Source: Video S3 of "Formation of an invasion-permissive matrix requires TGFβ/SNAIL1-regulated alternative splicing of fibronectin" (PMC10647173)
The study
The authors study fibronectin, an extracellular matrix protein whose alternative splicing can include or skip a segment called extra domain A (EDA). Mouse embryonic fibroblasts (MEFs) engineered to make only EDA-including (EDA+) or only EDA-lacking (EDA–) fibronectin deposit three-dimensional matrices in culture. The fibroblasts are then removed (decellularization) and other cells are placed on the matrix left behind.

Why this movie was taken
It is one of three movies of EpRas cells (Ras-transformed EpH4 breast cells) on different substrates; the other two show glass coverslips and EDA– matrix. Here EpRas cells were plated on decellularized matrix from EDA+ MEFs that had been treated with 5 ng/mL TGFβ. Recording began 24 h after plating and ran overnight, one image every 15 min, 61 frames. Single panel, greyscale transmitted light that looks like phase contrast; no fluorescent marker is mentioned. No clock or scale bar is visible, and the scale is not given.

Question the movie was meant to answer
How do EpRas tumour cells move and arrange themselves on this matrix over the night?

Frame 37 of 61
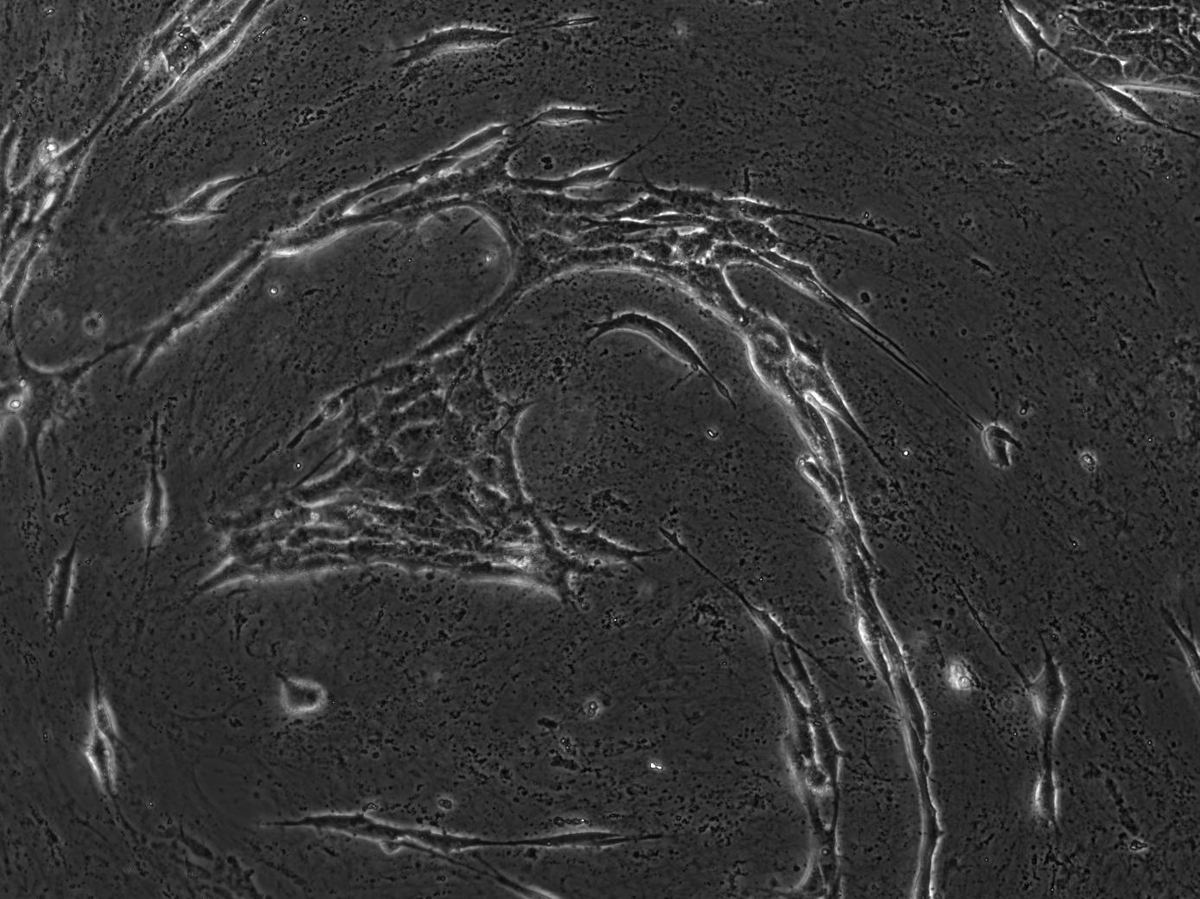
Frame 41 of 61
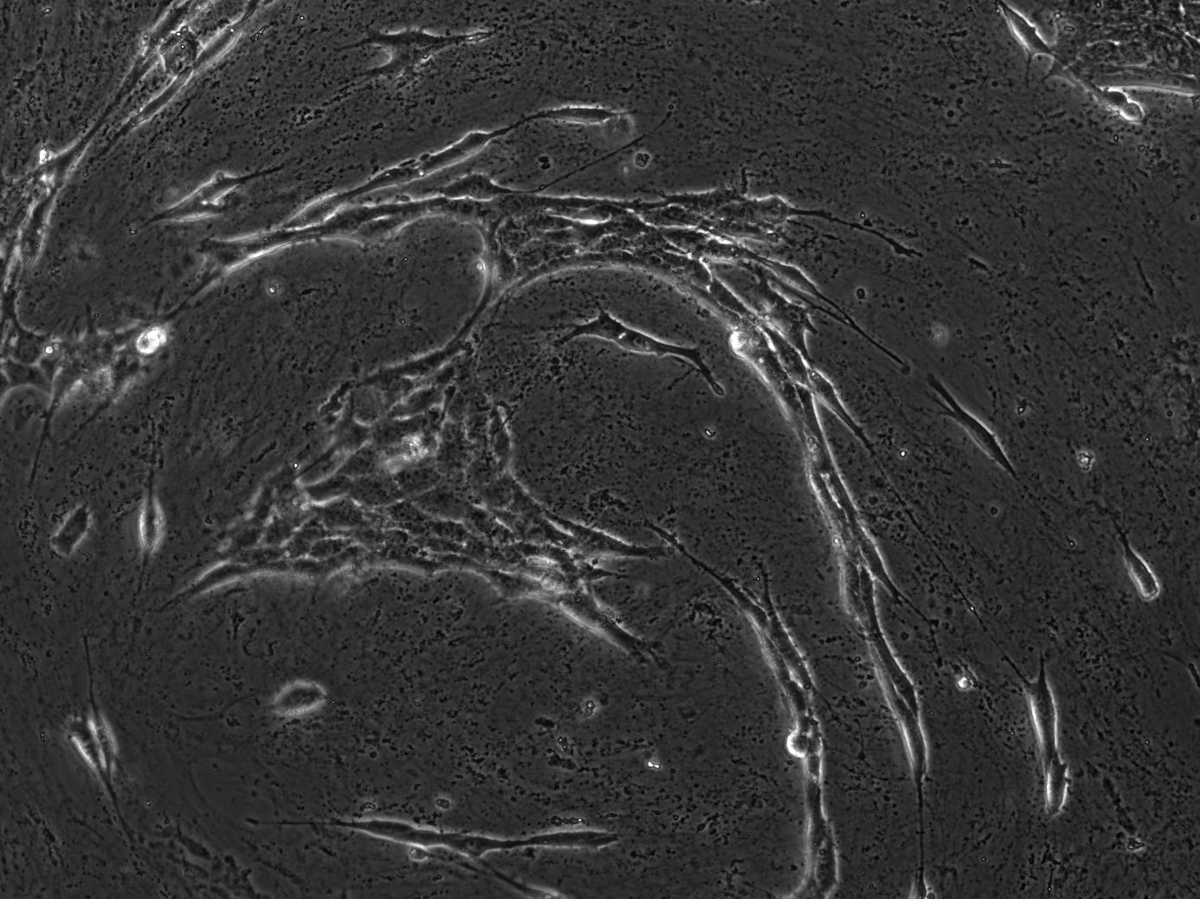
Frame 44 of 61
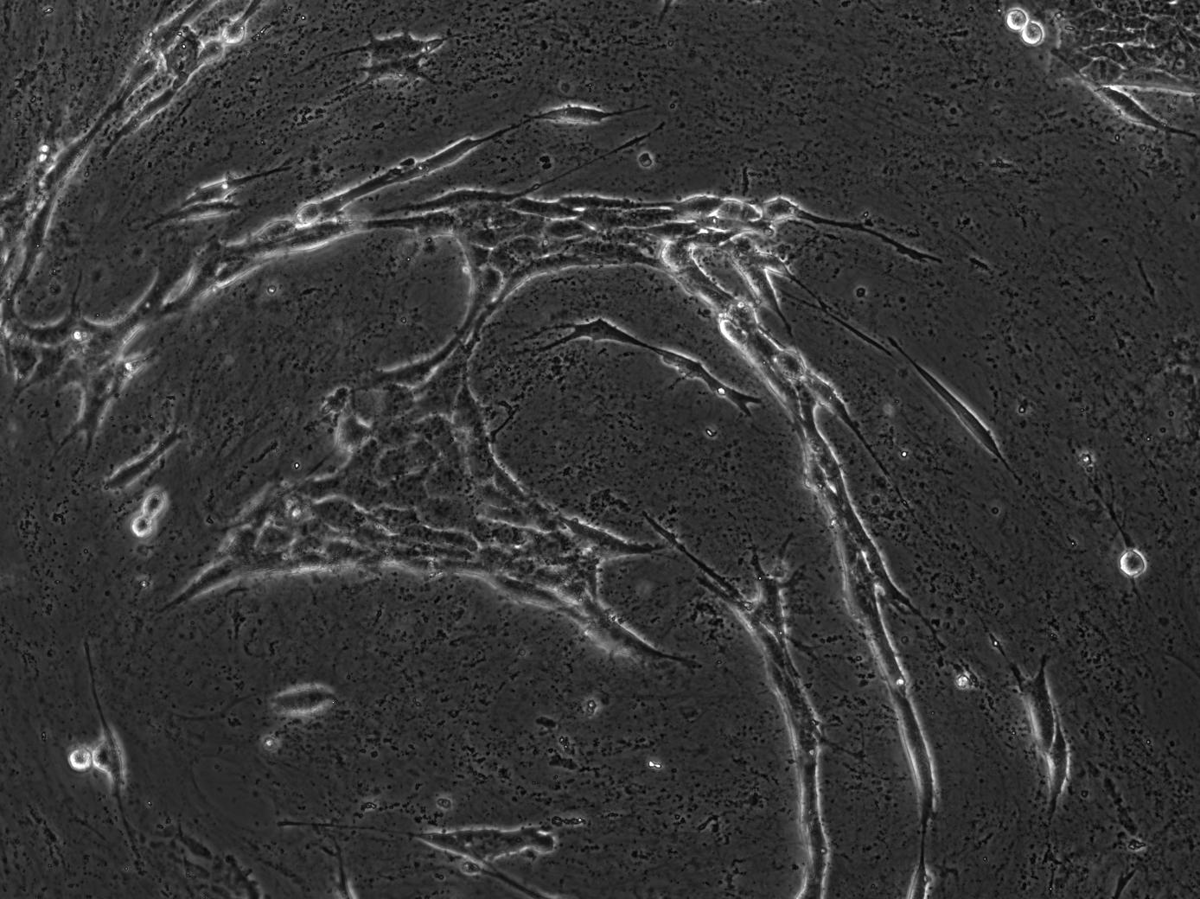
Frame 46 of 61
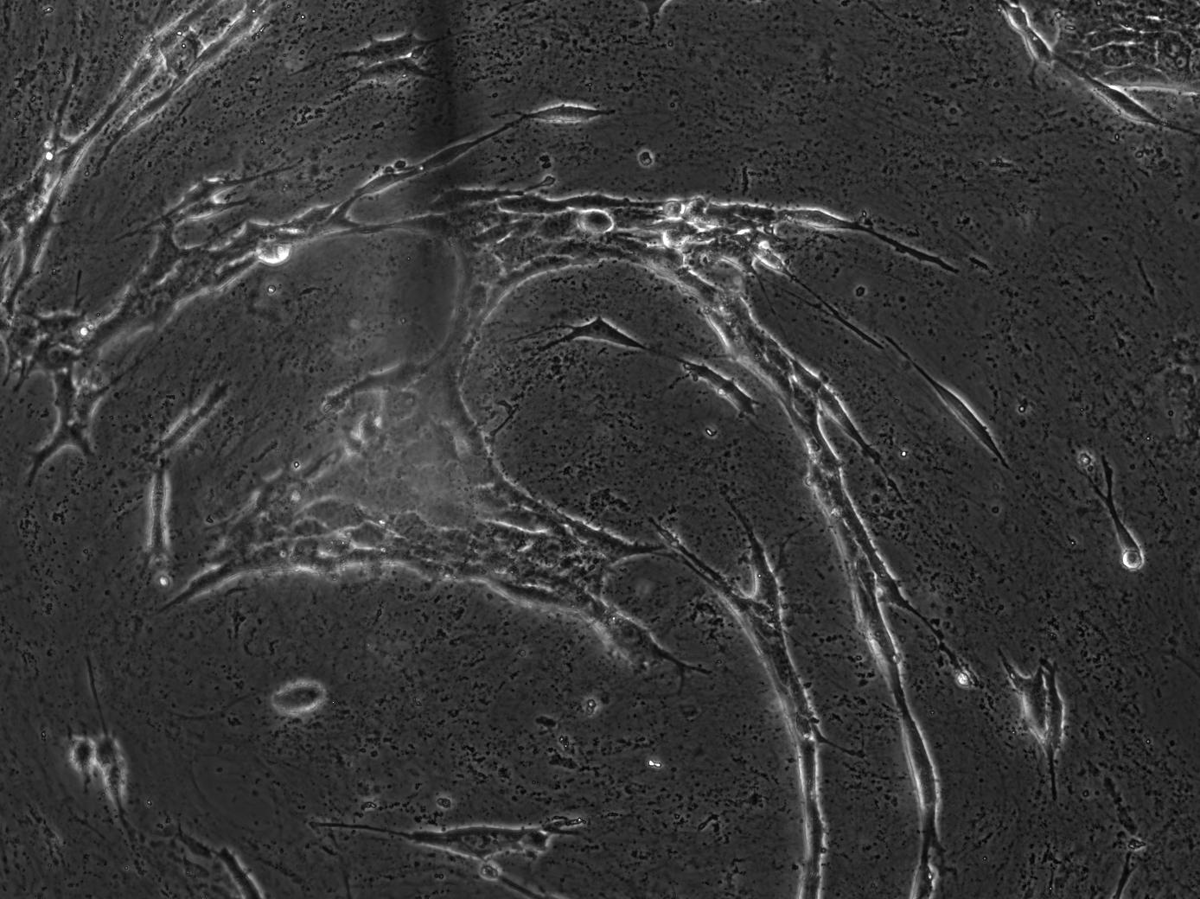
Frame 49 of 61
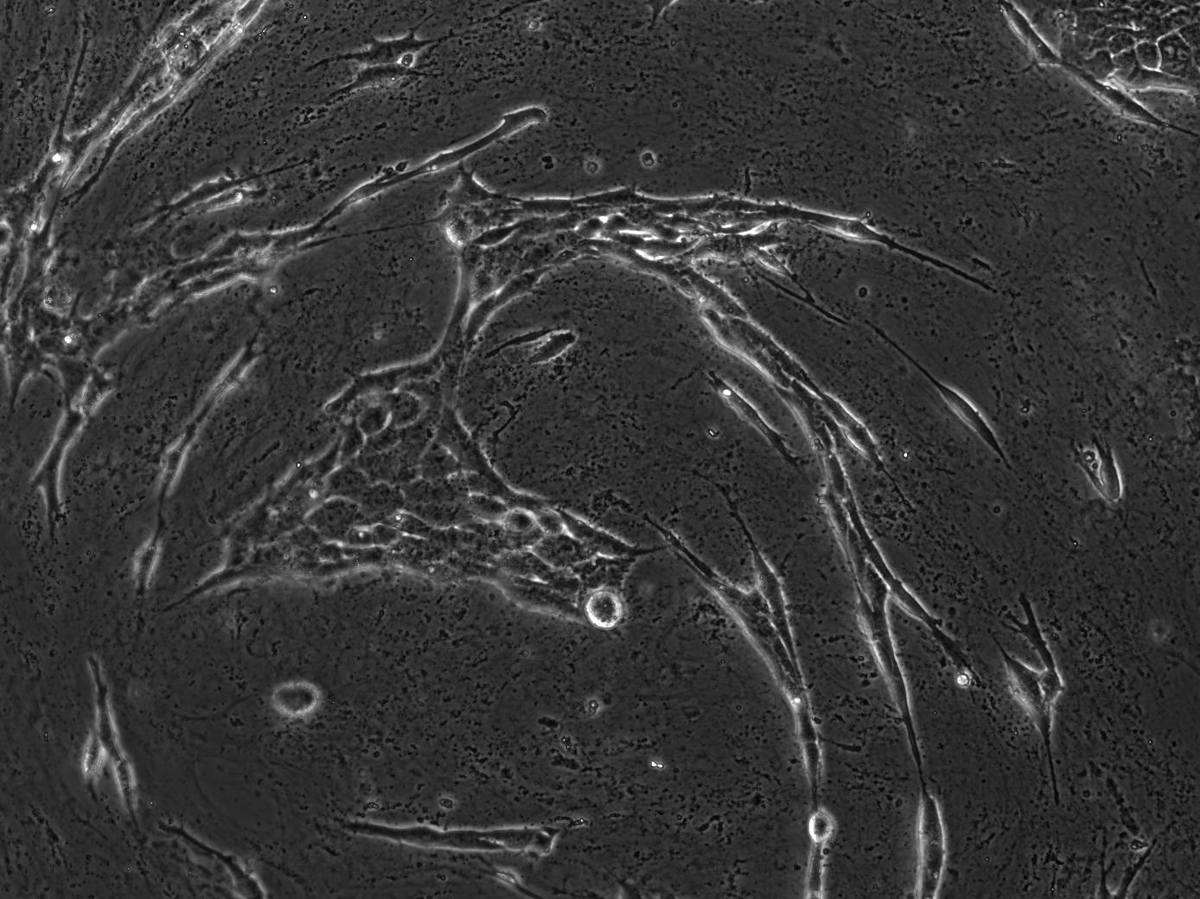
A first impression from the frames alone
A single freed cell apparently splits into two motile bodies without rounding up. In the close-ups from frames 38 to 42, the centre holds only one evident cell body plus a small rounded swelling on its tail thread. It is a bent spindle, then a many-pronged star, then a spindle again. By frames 43-45 it is a long profile with a broad part at each end. At frame 46 the bridge is very thin, and at frame 47 there are two separate bodies. Both keep changing shape and moving afterwards: the upper becomes a tadpole that joins the strand edge, and the lower elongates toward the strand. The lack of an obvious second cell beforehand weakens the overlap explanation in Note 14. Traction-driven splitting (cytofission) of a cell left binucleate by an earlier failed cytokinesis would fit, and cells did round up in the neighbouring strand at about frames 27-30. A motile cytoplast torn from one nucleated cell would also fit. The nuclei are not visible, so this is a hypothesis.

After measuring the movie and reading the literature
"Splitting cell" is probably two touching cells
In one event, a long tumour-cell body that seems to tear into two crawling cells is about 1.7-1.8 times the size of typical lone neighbours, has an internal seam before it parts, and came from a group that had just divided normally, so it is more likely two touching cells coming apart than one cell splitting, although no nuclear or membrane label exists to prove it.

The decisive test, labelled nuclei and membranes, cannot be run on this unlabelled movie, and there is one event. So I can say how likely each reading is, not prove one.

What is seen: a slender tumour-cell body leaves its strand at frame 36, crawls alone, changes from spindle to star and back, thins at a waist from 43, and at 46-47 becomes two bodies that move apart. It does not round up, and nothing visibly joins it. Drift is small and no frame is repeated.

That it was one cell is the weak point. The body measures about 1270 px, 1.8 times the median of seven lone cells. A second method gives 1.7 times the median of six. All four whole-body values there exceed all six lone cells, but the smallest only narrowly. A bright slit lies inside the body at 36, 37 and 41, the last near the later waist. Dark spots form two groups at 40-41, but the detector also marks edges and grains.

The history fits two cells. The earlier rounding is at the base of this very process: one round cell at 28, two round bodies at 29, beside a fork already advancing. A tailed body then stays with the strand at 36. The freed body is most simply an older cell plus one daughter; these identities are inferred. In the same movie a pair that is plainly two cells closes up into one outline at about 43 and 52. The EDA- movie has a look-alike, a two-lobed body drawing out a long bridge; none was seen in 16 sampled frames of the glass movie.

Several results go against me. The star at 39-40 looks like one cell, with no seam. A binucleate cell would also be large, so size does not separate the two readings. At 47 the parts sum to only 859 px, although the lower one is under-filled. Cytofission of a binucleate cell therefore stays open at about 18%, against about 65% for two apposed or sister cells. No failed cytokinesis was seen, and such fission is reported as rare. A torn-off cytoplast is about 8%; the upper body does shed a small tail piece that rounds and stays put.

The source paper treats only collective movement and invasion; the image of Fig. S8 could not be opened. Separation by traction on fibronectin is already published in fibroblasts. The cause of separation here is untested, and no claim is made beyond this event.

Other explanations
(1) Cytofission of one binucleate cell (about 18%). For: large size, two spot groups, opposite traction, thin bridge, coherent star at 39-40. Against: the division at its base made two round daughters, no failed cytokinesis was seen, slits precede the waist, and fission after blocked furrowing is cited at 2% per cell cycle. Size cannot separate this from two cells.
(2) Late separation of bridged sisters: inside the 65%. Timing fits: 2-3 h in normal adherent fibroblasts, up to 9 h when tension-driven. Against: a tailed body appears to stay behind at 36, and Ras-expressing fibroblasts separated without a stretched bridge.
(3) Motile cytoplast from one nucleated cell (about 8%). For: the shed tail piece, and the small lower-body area at 47 (349 px, under-filled). Against: both products are similar in size at 43-46 and crawl for hours.
(4) Unseen mitosis between 15-min frames (about 2%): no rounding from 36 to 47.
(5) A second cell entering at 42-46 (about 3%): none seen.
(6) Drift, splice or focus artefact (about 2%): a check.

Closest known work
Nearest, opened by passages: PMC5823655. Human BJ fibroblasts with arrested cytokinesis separate on stiff fibronectin by tension on the bridge. It cites Choudhary 2013 (interphase cytofission, 2% of cells per cycle; not opened) and warns that two close nuclei may be two interacting cells. Same: bridge stretched and broken by crawling on fibronectin. Differs: fibroblasts with known mitotic history. 
PMC6702736, opened by passages: BJ and BJ-LT separate by cytofission; HRas cells separate in 20-40 min without a stretched bridge; migrating cells often make transient contacts. 
PMC2645504 (abstract only): model of locomotion, cytofission and fragmentation. PMC9730121 (abstract only): review including traction-induced abscission.
Left as new: nothing established; at most a possible single case of cytofission in a Ras-transformed mammary cell.

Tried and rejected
Halo segmentation leaked into the matrix for the target. Region growth under-fills frames 38 and 47-lower and leaks on some lone cells. Width along normals failed on L6, L9, 47-up, 47-low, 50-low and 54-low, and truncated L8; these are excluded. Spot detection is not specific for nucleoli, and lone cells rarely show them. The EDA- dumbbell could not be assigned as a pair or a single cell before frame 41, so it is a look-alike only.

